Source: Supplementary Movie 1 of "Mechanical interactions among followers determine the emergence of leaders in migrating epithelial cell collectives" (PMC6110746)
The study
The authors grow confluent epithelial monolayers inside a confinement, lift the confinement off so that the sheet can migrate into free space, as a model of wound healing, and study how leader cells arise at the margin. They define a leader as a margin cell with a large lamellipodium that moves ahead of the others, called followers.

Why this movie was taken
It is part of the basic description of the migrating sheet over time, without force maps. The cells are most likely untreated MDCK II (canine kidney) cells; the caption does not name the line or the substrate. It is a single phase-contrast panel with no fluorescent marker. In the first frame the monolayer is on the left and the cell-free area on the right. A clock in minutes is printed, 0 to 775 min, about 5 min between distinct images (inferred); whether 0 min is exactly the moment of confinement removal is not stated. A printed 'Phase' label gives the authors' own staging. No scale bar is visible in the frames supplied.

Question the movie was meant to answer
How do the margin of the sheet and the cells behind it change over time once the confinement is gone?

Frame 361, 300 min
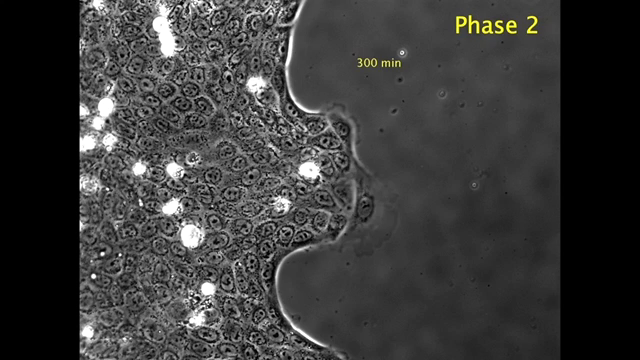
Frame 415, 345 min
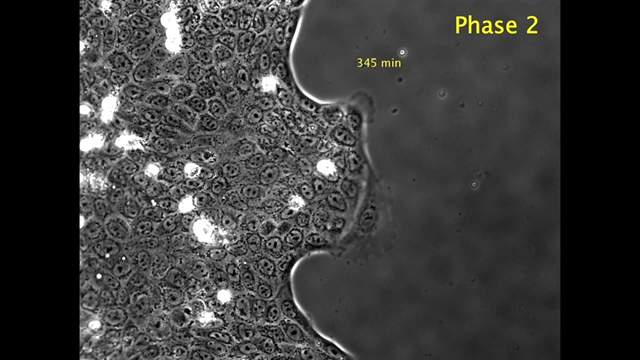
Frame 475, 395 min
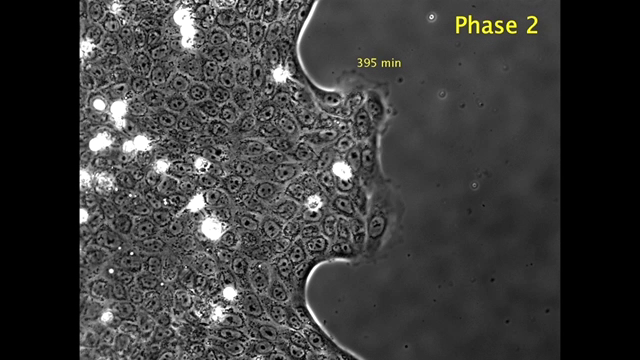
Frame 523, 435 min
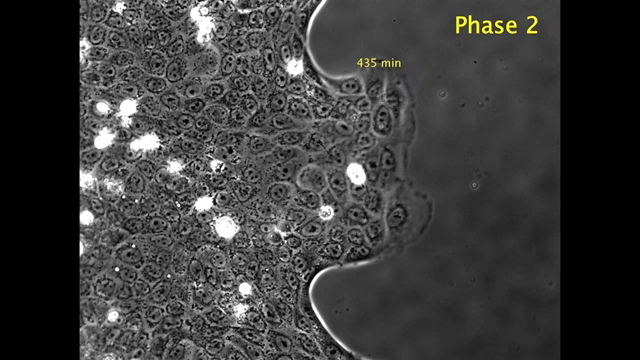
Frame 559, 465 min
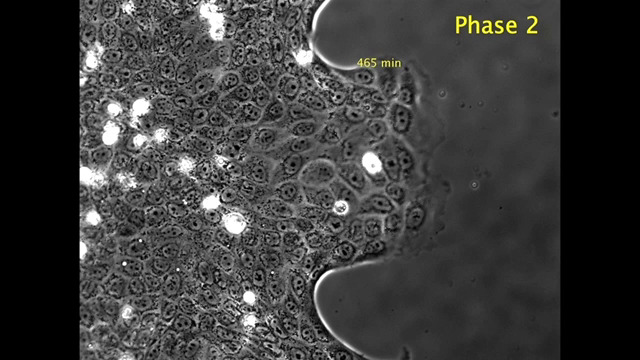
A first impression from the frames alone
Leadership is intermittent: one cell stalls and recovers several times while shoulder cells lead in between. Seen: the leader's nucleus nearly stops by 345 min, advances again by 435 min, slows by 500 min, speeds up by 530 min, loses its fan at 575 to 600 min, recovers by 630 min and stalls again by 695 min. Shoulder cells outpace it at 395, 500 and 600 min. Before the 435 min recovery the lamellipodium regrows before the nucleus moves. The background's leader definition suggests a stable identity, but here leading behaves like a reversible state passed within a small group. Inference: this could be a relaxation cycle of Rac-driven spreading, tension build-up, adhesion release and recovery, or competition through shared junctions. The movie cannot show whether it is periodic.

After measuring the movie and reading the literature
Lead cell turns sideways once, then advances
In one healing cell sheet, the original front cell stopped advancing once for about 75 minutes while it crawled sideways with its skirt still spread, then advanced again as neighbours drew level; this is one cell in one outgrowth, with no sign of cells taking turns or of a regular rhythm.

The tests that would settle cause cannot be run here: this field has no force map or polarity marker, and the other leader I could follow for hours, in Movie 4, did not stall. What follows concerns one leader in one outgrowth.

The first reader saw the leader stall and recover several times while shoulder cells led in between. I tracked the leader, three shoulder cells, a follower and two dead cells at every distinct 5-min image. Debris on the substrate hardly moves during the main stall, so it is not drift.

One of the four stalls holds as stated. From 310 to 385 min the leader advances at 0.05 px/min while its neighbours continue at 0.24-0.35. The stop at 580-605 min is brief (0.12) and fails a fixed criterion of a sustained stall; at 490-510 min it only slows; the last, from about 655 min, comes when an opposing sheet has entered. By the same criterion shoulder C stops once, at 545-570 min, and A and B never.

In the main stall the leader's net movement points 77 degrees off the forward axis, down the margin. The lamellipodium ahead thins from about 36-39 to 31 px and never disappears; a forward lobe regrows from about 385 min, before the nucleus follows. C's stop is also sideways, toward the upper gap. I infer a swing of protrusion and a recovery; the cause is untested. Path speed also halves, so load from followers may contribute.

Hand-off is not supported. Shoulders do not accelerate when the leader stalls. Speeds correlate positively (0.61, 0.67), but neither the positive nor the negative peaks for shoulders pass a surrogate test, so weak competition is not excluded; no period stands out (p 0.46). Order changes once: the leader's nucleus is ahead until about 500 min, then level with or up to 10 px behind two shoulders until 650. That is slow levelling, not alternation.

The paper reports new leaders arising in the outgrowth in Phase 2, citing this movie, and a reviewer read it as tip splitting. None of the five main figures plots the first leader's stall, turn or recovery. Transient occupation of the front is known in other collectives (PMC5664975). No independent repeat was found in five movies; Movie 9's control panel is the same field. This is a modest single-cell example of a leader that steers, not evidence that leadership is passed around.

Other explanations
1. Hand-off or competition between leader and shoulders. Predicts anticorrelation. L correlates positively with A and B over 300-600 min (0.61, 0.67); most negative lagged r -0.28 (B), p(min) 0.88, phase-randomised surrogates. But the positive peaks are not significant either (A p 0.78, B p 0.23), so the test is weak and hand-off is unsupported rather than excluded; L-minus-shoulder speed has a dip of -0.43 at 60 min in its autocorrelation, untested. About 10%.
2. Rac/tension oscillator. Strongest spectral peak 278 min, p 0.46 against AR(1), in a 500-min record: untestable with 1 sustained stall. About 5%.
3. Follower load or tension holds the leader back. The stall follows its greatest lead over F (47 px near 280 min, 29 px by 380) and would explain the halved path speed. No force map for this field. About 15%.
4. Drift, refocus, repeated frames: excluded for 310-385 by debris and by neighbours moving on. About 2%.

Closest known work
Nearest opened: PMC5664975 (review, passages read). It describes a group whose front cells change about every 50 min and hold front positions only transiently, and border cells where the leader role goes to the best responder. Same: leading as a reversible position. Different: other tissues, with neighbour rearrangement; here the cell stays at the margin.
PMC6110746 (source, opened): same field, new Phase 2 leaders; not the stall, turn and recovery.
Left as new: one tracked example of an MDCK leader losing forward progress sideways and recovering.
Search abstracts only, not opened: PMC11023636, PMC4776176, PMC7314837, PMC5379206 (tortuous MDCK trajectories without HGF, which makes sideways excursions unsurprising). Five queries; none returned a paper measuring pauses of one MDCK leader.

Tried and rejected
Drift. Anticorrelation with shoulders (not found, weak test). Period (p 0.46). Fan loss in stalls (thinning only). A second sustained stall at 580-605 (fails the fixed criterion). Movie 7 colour-based tip speed failed. Movie 4 tip failed at first and works only at some times in a check. Summed fringe angle in a check is contaminated by neighbours' fringes and not used; leader front after about 640 min merges with the opposing sheet.

